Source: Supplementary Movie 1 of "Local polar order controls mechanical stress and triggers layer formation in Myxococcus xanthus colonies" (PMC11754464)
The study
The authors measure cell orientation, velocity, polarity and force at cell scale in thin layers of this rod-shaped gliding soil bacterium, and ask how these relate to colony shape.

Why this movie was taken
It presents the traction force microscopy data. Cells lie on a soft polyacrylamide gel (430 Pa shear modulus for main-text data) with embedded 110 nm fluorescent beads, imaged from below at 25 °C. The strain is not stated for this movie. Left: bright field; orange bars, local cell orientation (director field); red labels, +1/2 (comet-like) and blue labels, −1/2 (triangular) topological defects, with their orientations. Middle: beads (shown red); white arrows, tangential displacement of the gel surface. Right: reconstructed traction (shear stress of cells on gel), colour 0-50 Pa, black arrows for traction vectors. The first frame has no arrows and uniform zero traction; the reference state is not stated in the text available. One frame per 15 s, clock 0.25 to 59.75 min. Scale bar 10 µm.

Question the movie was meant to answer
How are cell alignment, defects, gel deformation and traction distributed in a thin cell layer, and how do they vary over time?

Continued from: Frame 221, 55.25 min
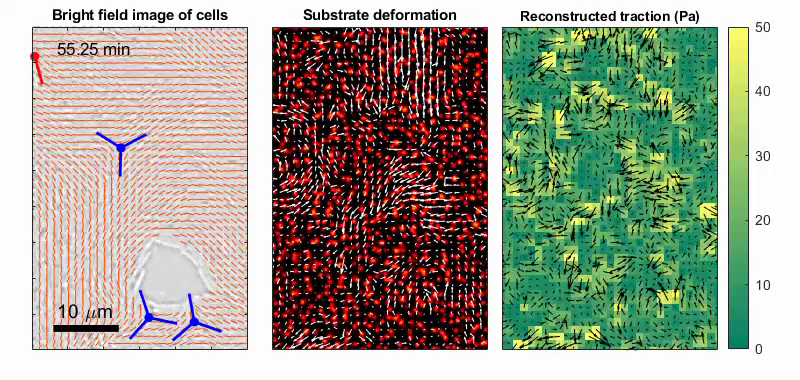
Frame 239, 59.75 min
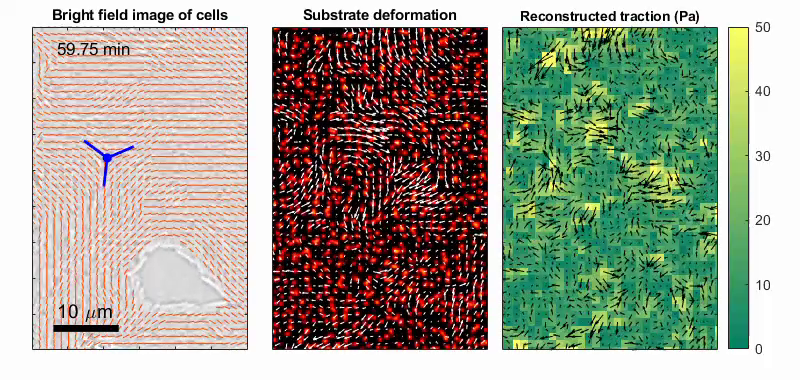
The rim cells absorb both −1/2 defects below the gap: one is undetected from 55.75 min, the other from 56.25 min, with no +1/2 beside either. They then draw one lower corner into a long point, mostly after 58.25 min. At a sharp tip, rods from the two sides can meet almost parallel instead of turning around the edge, so the rim probably needs fewer compensating defects. The defects vanish before most of this lengthening, however, so local realignment must have begun earlier. Traction beside that corner peaks around 56.25–56.5 min, as the defects are lost, and fades as the tip grows, again arguing against a hotspot pulling it out. A +1/2 moving along the field's edge comes briefly into view and is gone after 56.75 min.

Beyond the arch, the crosswise gel shift weakens, while about 6 µm from the remaining −1/2 the shift turns parallel to the rods by 58.25 min, with traction reaching 50 Pa, consistent with collective axial propulsion. The defect still moves only about 2.5 µm. Over the hour the gap loses some 40–45% of its area, most steeply around 37–41 min. Alignment largely outlasts the intermittent flares of load, while the gap's boundary repeatedly gains and loses defects.

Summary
The packed *M. xanthus* rods form an active nematic: neighbours align while gliding complexes and pili, known from other work, load the gel. At 0.25 min the cells arch around a cell-free gap, and the zero traction there probably marks the reference. By 1 min, traction appears in patches about a cell length across. Average traction then rises from about 9 Pa to a plateau near 15–16 Pa, which may largely reflect growing difference from that reference. At any moment only a few small spots, about 1% of the area, reach the 50 Pa ceiling.

Between 19 and 38 min the cells move +1/2 defects through the sheet. One advances mostly head-first with pauses and retreats, approaches another near 28 min, separates, and is lost at the gap's rim by 38.25 min. Afterwards one −1/2 persists where domains meet. Two −1/2 defects below the gap come and go between 52.25 and 56.25 min.

Domains stay ordered, but the arch has been reorganised around the lasting −1/2. Cells also shrink the gap by some 40–45%, fastest around 37–41 min, and draw it into a point. One rod projects into the gap for about ten minutes (42–52 min) without crossing it.

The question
Partly answered. Alignment is long-ranged, with few defects, where domains meet or beside the gap, and changes slowly: it is still strongly correlated with itself after 10 min. Traction is patchier. Its fluctuations at a site lose about half their correlation in 1 min and most of it in 4 min, on top of a lasting pattern of favoured sites. Gel displacement is smoother, as elastic coupling predicts. Strong displacement runs mostly along the rods around 25–37 min, but mostly across them after about 49 min, chiefly beyond the arch, with no overall preference across the hour. Hotspots do not map onto defects: traction within 2.5 µm of cores averages about 16 Pa for +1/2 and 14 Pa for −1/2, against 15–16 Pa at random places. One +1/2 moves into a loaded region (21–24 min) and leaves it behind (31.75 min). A directional pattern around defects would need averaging over many of them. The probable loaded reference, the display ceiling and edge detections limit conclusions, and no frame separates pili from gliding.

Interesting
First, several sites are loaded again and again, including the arch's flank, its outer crown and the field's lower edge, while defects come and go; mean maps for 30–45 and 45–60 min correlate at 0.8. Cells might repeatedly engage there, or load in the reference frame might leave an imprint, which would reappear at fixed places in just this way. I am confident of the recurrence, not its cause. Removing the cells at the end would give a relaxed reference; pilus and gliding mutants would identify the engine.

Second, the gap's rim seems to absorb defects (38.25 and 55.75–56.25 min) and host compensating ones. An aligned boundary could carry topological charge. Confidence is moderate, since detection near the rim is uncertain. Single-cell segmentation and winding-number measurements around the rim could test it.

Third, a +1/2 core moved about 4 µm in 15 s near 29 min, against a typical gliding speed of about 2 µm per minute [PMC10803039]. Rods may reorient so that the core outruns the cells, though a detection jump is possible; confidence is low to moderate. Faster imaging with tracked cells, including non-reversing mutants, would separate reorientation, transport and reversals.

